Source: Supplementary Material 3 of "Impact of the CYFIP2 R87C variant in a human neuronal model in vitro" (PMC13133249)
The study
The authors use CRISPR/Cas9 to put the R87C variant of CYFIP2, a member of the actin-regulating WAVE complex, into human embryonic stem cells (H9 line). They differentiate the cells into neural progenitor cells (NPCs), cortical neurons and cortical organoids and compare them with wild type.

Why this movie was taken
It belongs to the cell tracking assay on NPCs, which compares wild-type and homozygous R87C cells, each with or without the ROCK inhibitor Y-27632. The file has no label, so which genotype and treatment it shows is unsure. Live NPCs were plated in glass-bottom 96-well plates and imaged at about 50% confluency by digital phase contrast (grey, no fluorescent marker; cells bright on black), 20X objective, 37 °C. The picture appears to be a 2 × 2 mosaic of adjoining fields, with seams visible at the middle. One image every 2.5 min for 1 h (25 timepoints). No clock or scale bar is printed.

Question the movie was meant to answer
How do the NPCs move and change shape over one hour in this condition?

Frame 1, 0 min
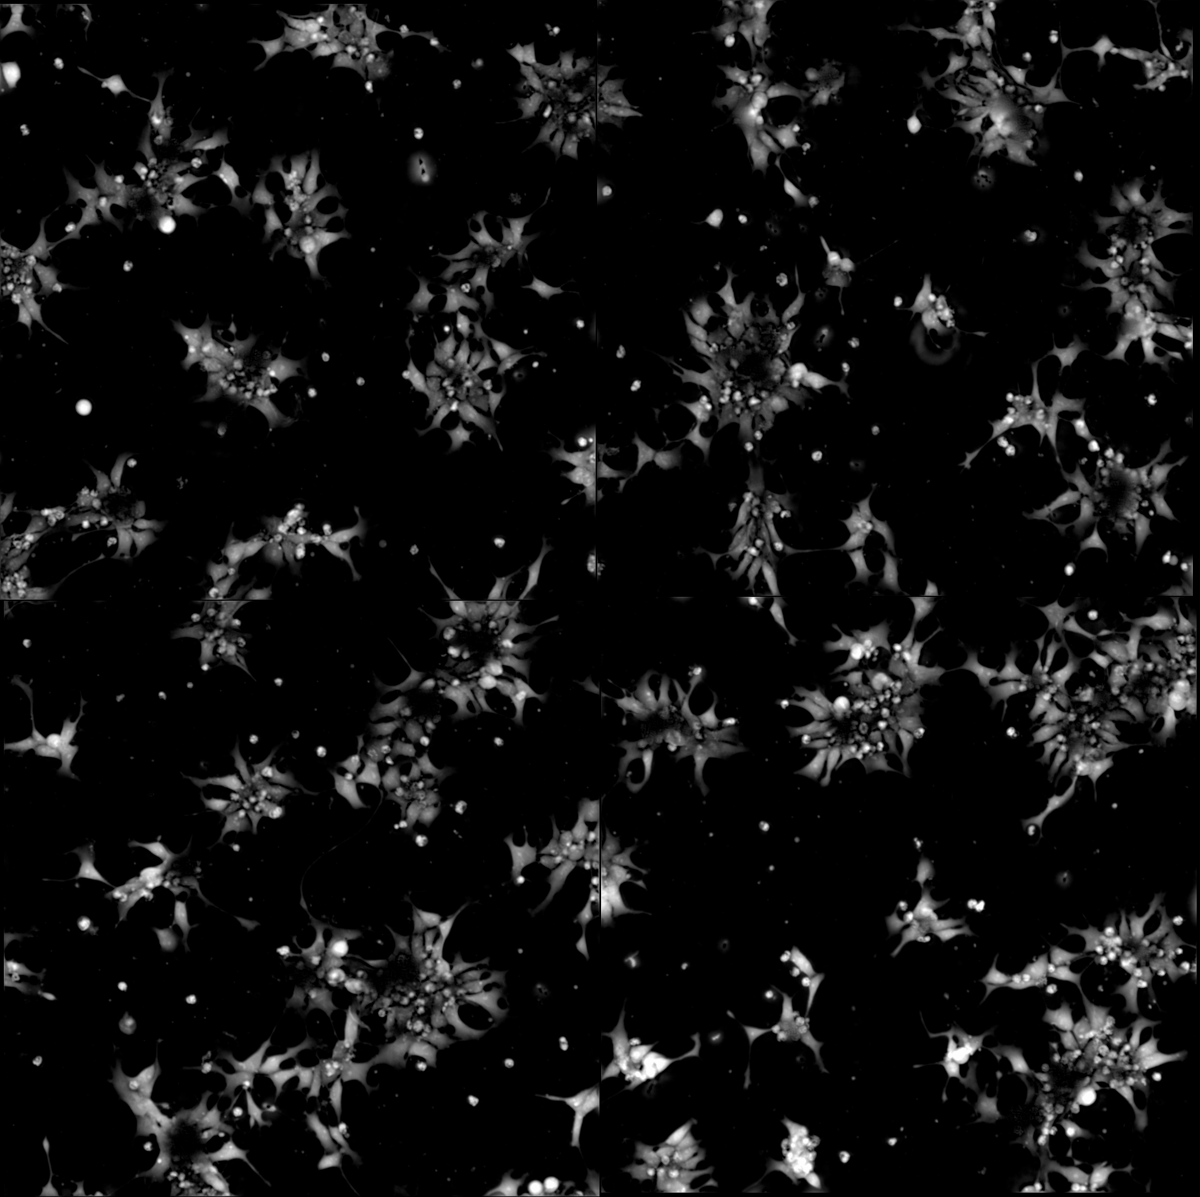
These human neural progenitors move by balancing two actin systems. At the leading edge, active Rac1 releases the WAVE complex, of which CYFIP2 is a subunit, to switch on Arp2/3, and branched actin pushes the membrane out. Behind it, ROCK keeps myosin II active, so the cell body contracts and the rear lets go, while cadherin contacts hold neighbours together. In other work, R87C and related CYFIP2 variants are thought to loosen WAVE inhibition; Y-27632 removes much of the contractile side. The experiment asks how either change alters migration and shape, but one frame cannot tell us which condition this is.

At the start, the progenitors are attached and already polarised. Most sit in rosette-like colonies, with rim cells pointing outward as wedges or tapered processes and smaller cells crowded at the centre. Curved, concave edges between neighbouring processes suggest that the cells are under tension between adhesion points, though a still image cannot measure force. Long, thin processes reach into open substrate or link colonies; they could be exploratory protrusions or tails that have not retracted. Contrast here follows optical thickness, so the bright round cells on and between colonies are thick and poorly spread: mitotic, loosely attached or dying. The bare substrate leaves room for outward migration.

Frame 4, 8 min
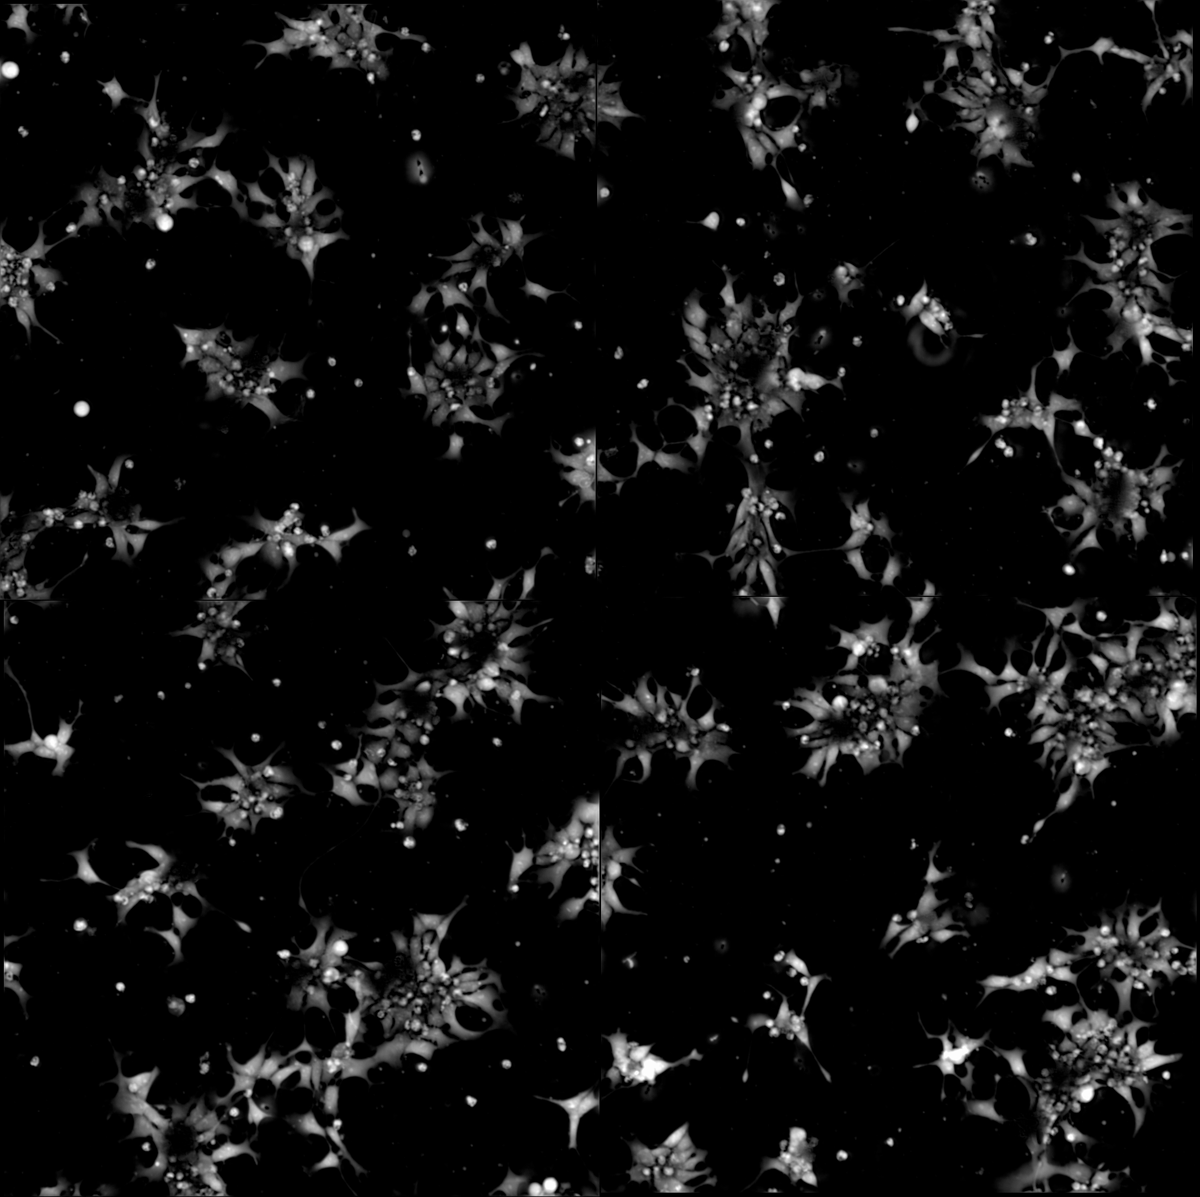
The progenitors are remodelling their edges far faster than they move their bodies. Over 8 min the colonies keep their places and basic outlines, while individual processes at the rims lengthen, thin or pull back. Small shifts shared by all fields are stage offset, not migration.

In the small isolated cluster near the large colonies, thick central cells dim as if flattening and the cluster stretches along one process, as expected if adhesion and protrusion are spreading them. In the cluster beside it, one arm shortens and blunts while its thin downward branch narrows, leaving a distal swelling. This suggests that the cell is withdrawing cytoplasm while the tip still adheres. Outside the upper-left colony, a bipolar cell tethered to it by a thin process pulls in its long outer process and edges toward the colony. Protrusion and retraction therefore occur side by side, but neither reveals genotype or ROCK status.

A bright round pair beside the stretched cluster dims between 2 and 5 min, yet two faint outlines stay in place. The cells have probably not left; focus or phase reconstruction could explain the drop, so it is not good evidence of detachment or lysis.

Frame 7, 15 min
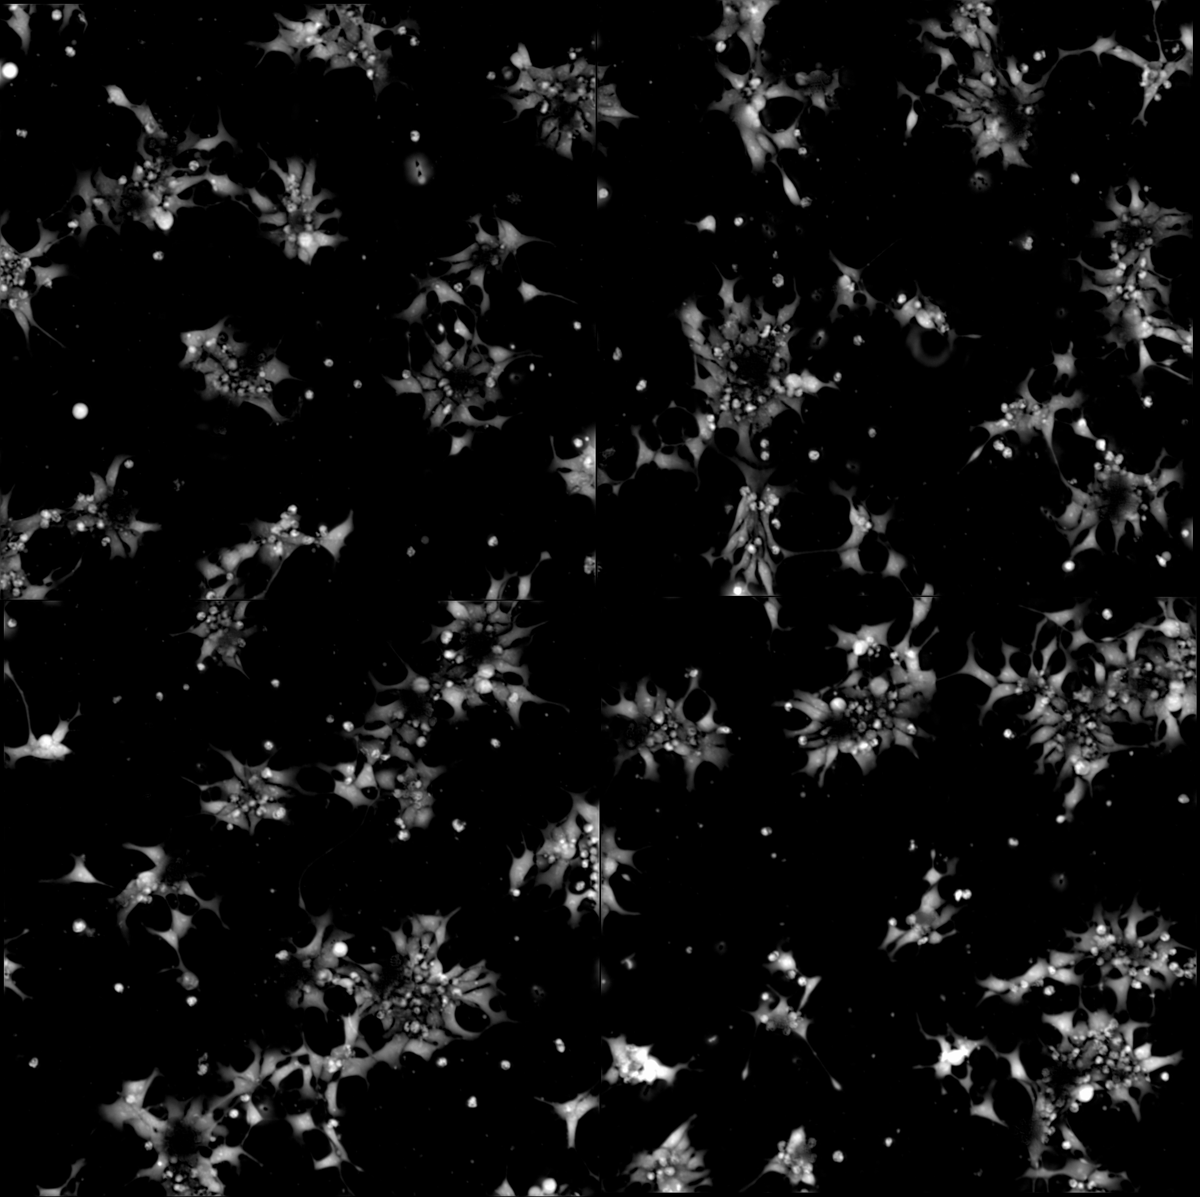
The progenitors keep exploring with individual arms while their colonies hold position, so adhesion and protrusion are still being redistributed within cells more than bodies are being carried forward. A small cluster beside the large rosette, compact at 8 min, spreads into several pointed arms, including one toward the neighbouring cluster. Probably Rac-WAVE-Arp2/3 activity pushes these out and new adhesions hold them. Near the upper colonies, a teardrop-shaped cell becomes a slender spindle.

One body does travel. The bipolar cell outside the upper-left colony has closed in by most of a body width since the start and now meets the colony's tip through a broad contact, perhaps drawn in along its tether.

Elsewhere adhesions give way. Below the large colony on the right, a rim cell's long tapered process with a swollen tip shortens to a stub over several frames. The colony does not follow it, so this looks like arm withdrawal rather than rear release during migration, probably driven by actomyosin. Some contraction therefore persists, but ROCK inhibition cannot be excluded, because it is often partial.

The round pair beside the thinning cluster is fully bright again at 15 min in the same place. The same cells were there throughout, so their fading was an imaging change, not lysis or a new division.

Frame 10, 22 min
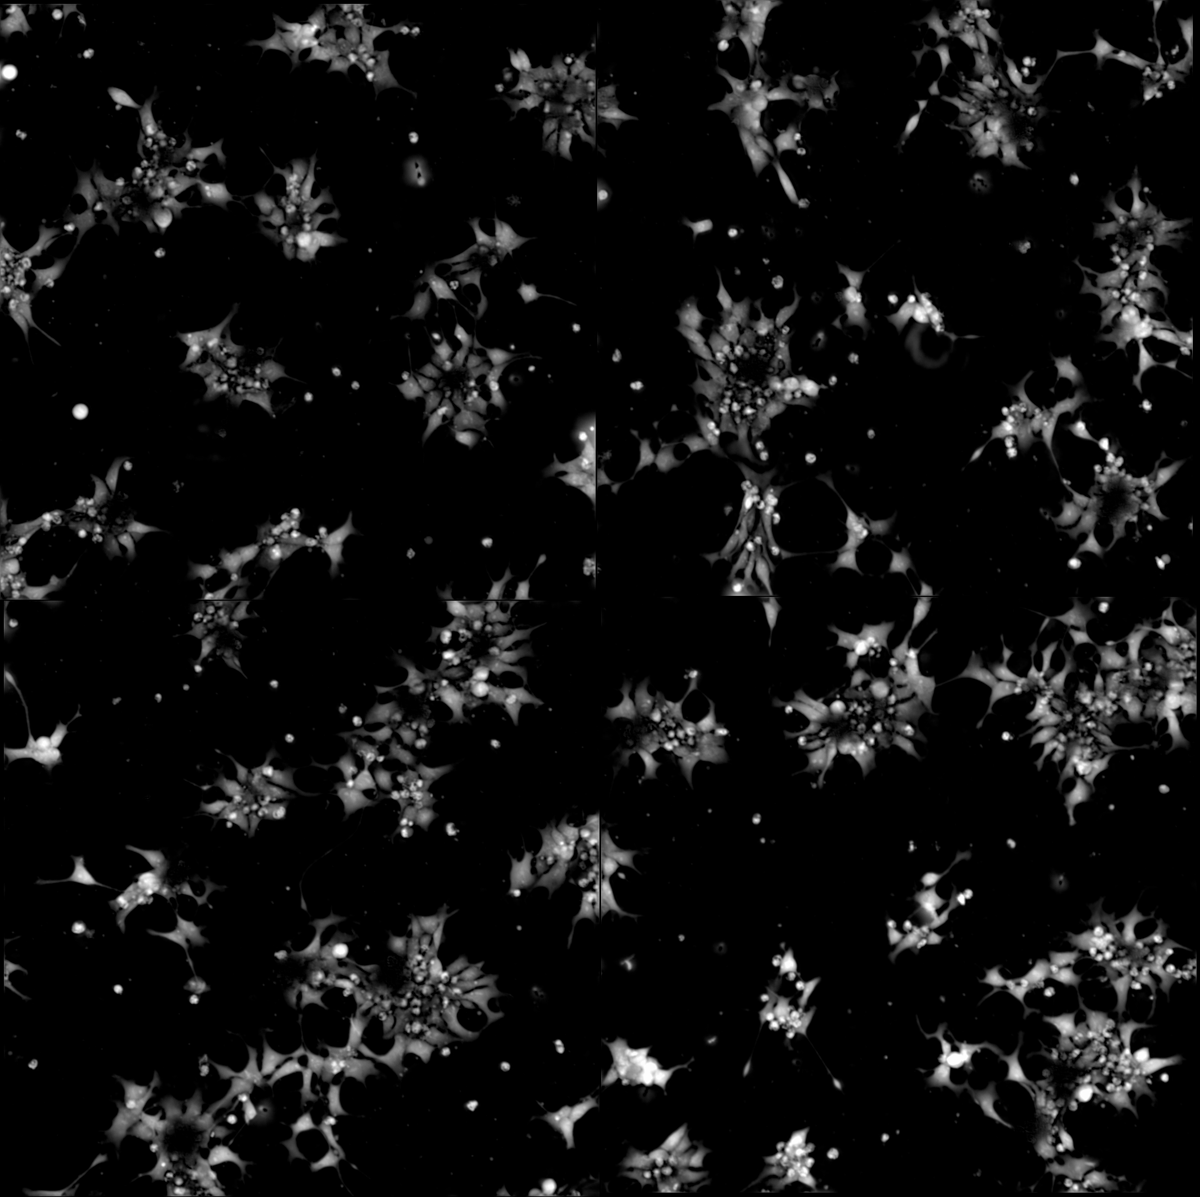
The progenitors are now giving up some recent protrusions, showing that a new arm becomes useful for migration only if its adhesions mature. The small cluster beside the large rosette, which had spread into several points by 15 min, loses its arm toward the neighbouring cluster between about 18 and 20 min and becomes compact again. I suggested that new adhesions held those arms; at least this one was short-lived.

Contraction is also visible in the isolated cluster in the lower right. Its spread central cells draw into a thicker, narrower clump while two long processes stay extended, so tension is probably acting between the cell bodies and anchored tips.

Protrusion succeeds elsewhere. On the right, a small star-shaped cell broadens and joins the adjacent colony, perhaps through new cadherin contacts. The spindle near the upper colonies lengthens further. The large rosettes still hold their places, so exploration continues to outpace net migration.

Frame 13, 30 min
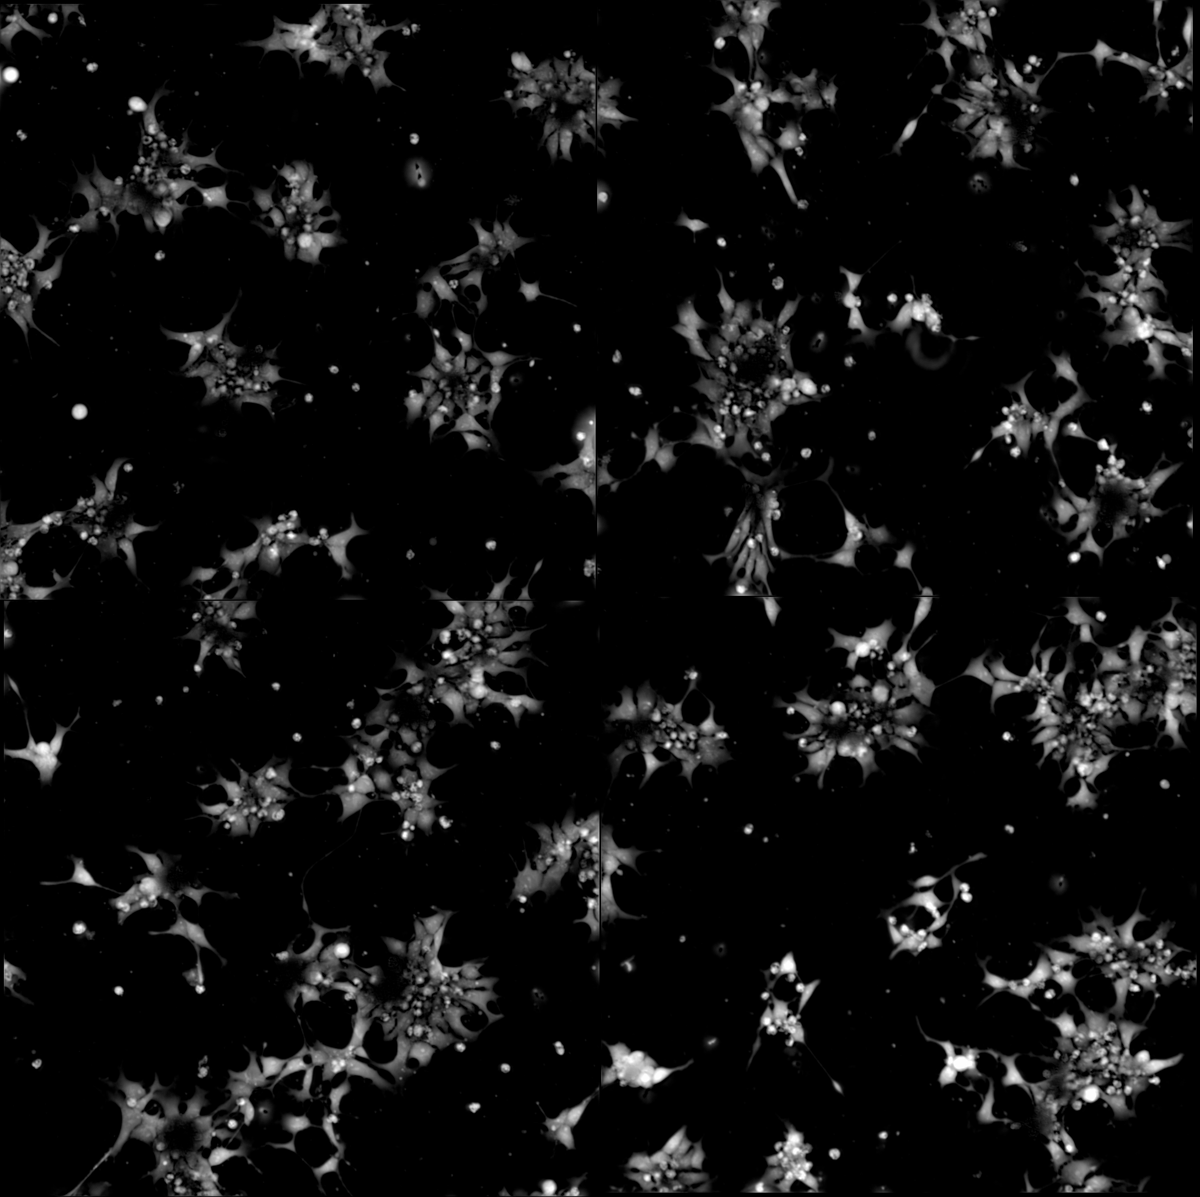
The progenitors now redistribute their contacts inside small clusters, opening gaps between cells without leaving the group. In the cluster just above the lower-right colonies, the dim, thin-looking centre parts by 25 min and the opening widens through 30 min, while cells remain joined around it and one arm lengthens outward. By 30 min a neighbouring process meets that arm and encloses a second, smaller gap. Probably peripheral adhesions hold while cells spread or pull against weaker inner contacts; we cannot separate the two.

Retraction need not end in a lasting stub. Below the large right-hand colony, the same rim cell again has a pointed arm at 22 min, then a short, broad, forked foot by 28 min, consistent with renewed lateral protrusion, probably Rac-WAVE driven. The compact cluster beside the large rosette likewise re-extends, narrowing at its waist.

At the upper left, the once separate cell that reached the colony's tip moves in by almost another body width and rounds up by about 30 min. Lost adhesion or mitotic entry could explain the rounding. The large colonies still show little net displacement.

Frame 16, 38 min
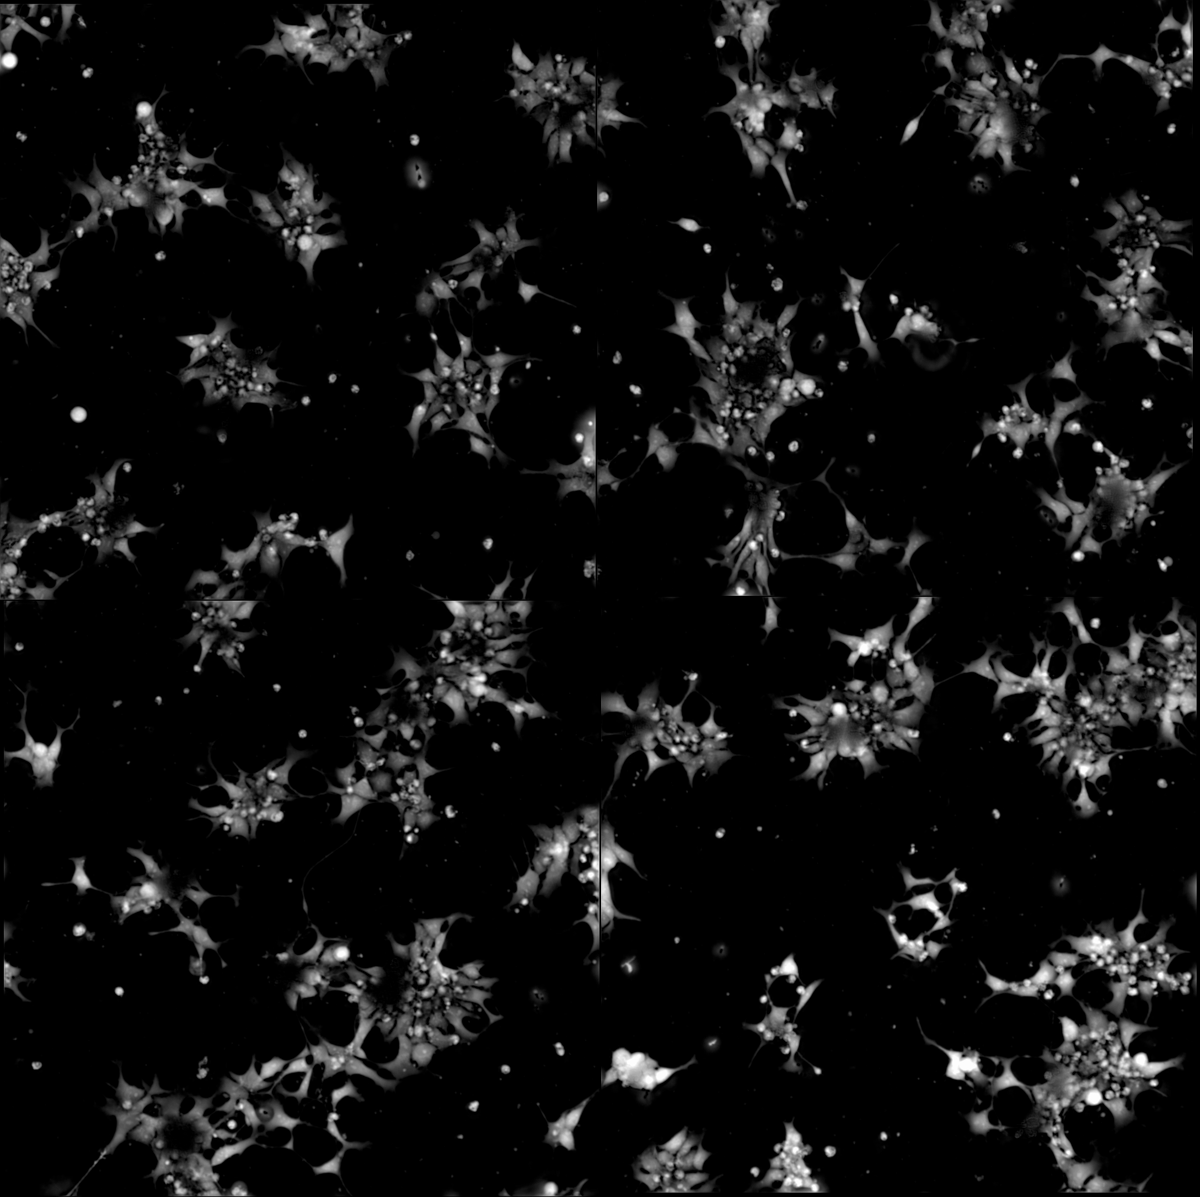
The progenitors are letting go of anchored arms while cytoplasm and cell bodies reposition behind them. In the isolated cluster at the lower right, cells extend along the long process as its swollen tip holds until 35 min; by 38 min the tip has moved inward. That sequence suggests tension built until adhesion failed, another sign that a process can guide body movement, although the whole cluster barely shifts.

The ring-shaped cluster draws in the arm it had extended outward by 30 min. From 32 to 38 min the cell at that arm's base pushes a new branch in the opposite direction, while the second gap stays enclosed beneath them. Protrusive activity has probably been redirected rather than shut down. Another fine process starts outward from the ring's corner on the same side. A mid-left colony withdraws two neighbouring arms, whereas a small cell beside the large upper rosette stretches a long foot into open substrate.

The rounded cell at the upper-left colony's tip stays round without visible cleavage, so mitosis remains unproven.

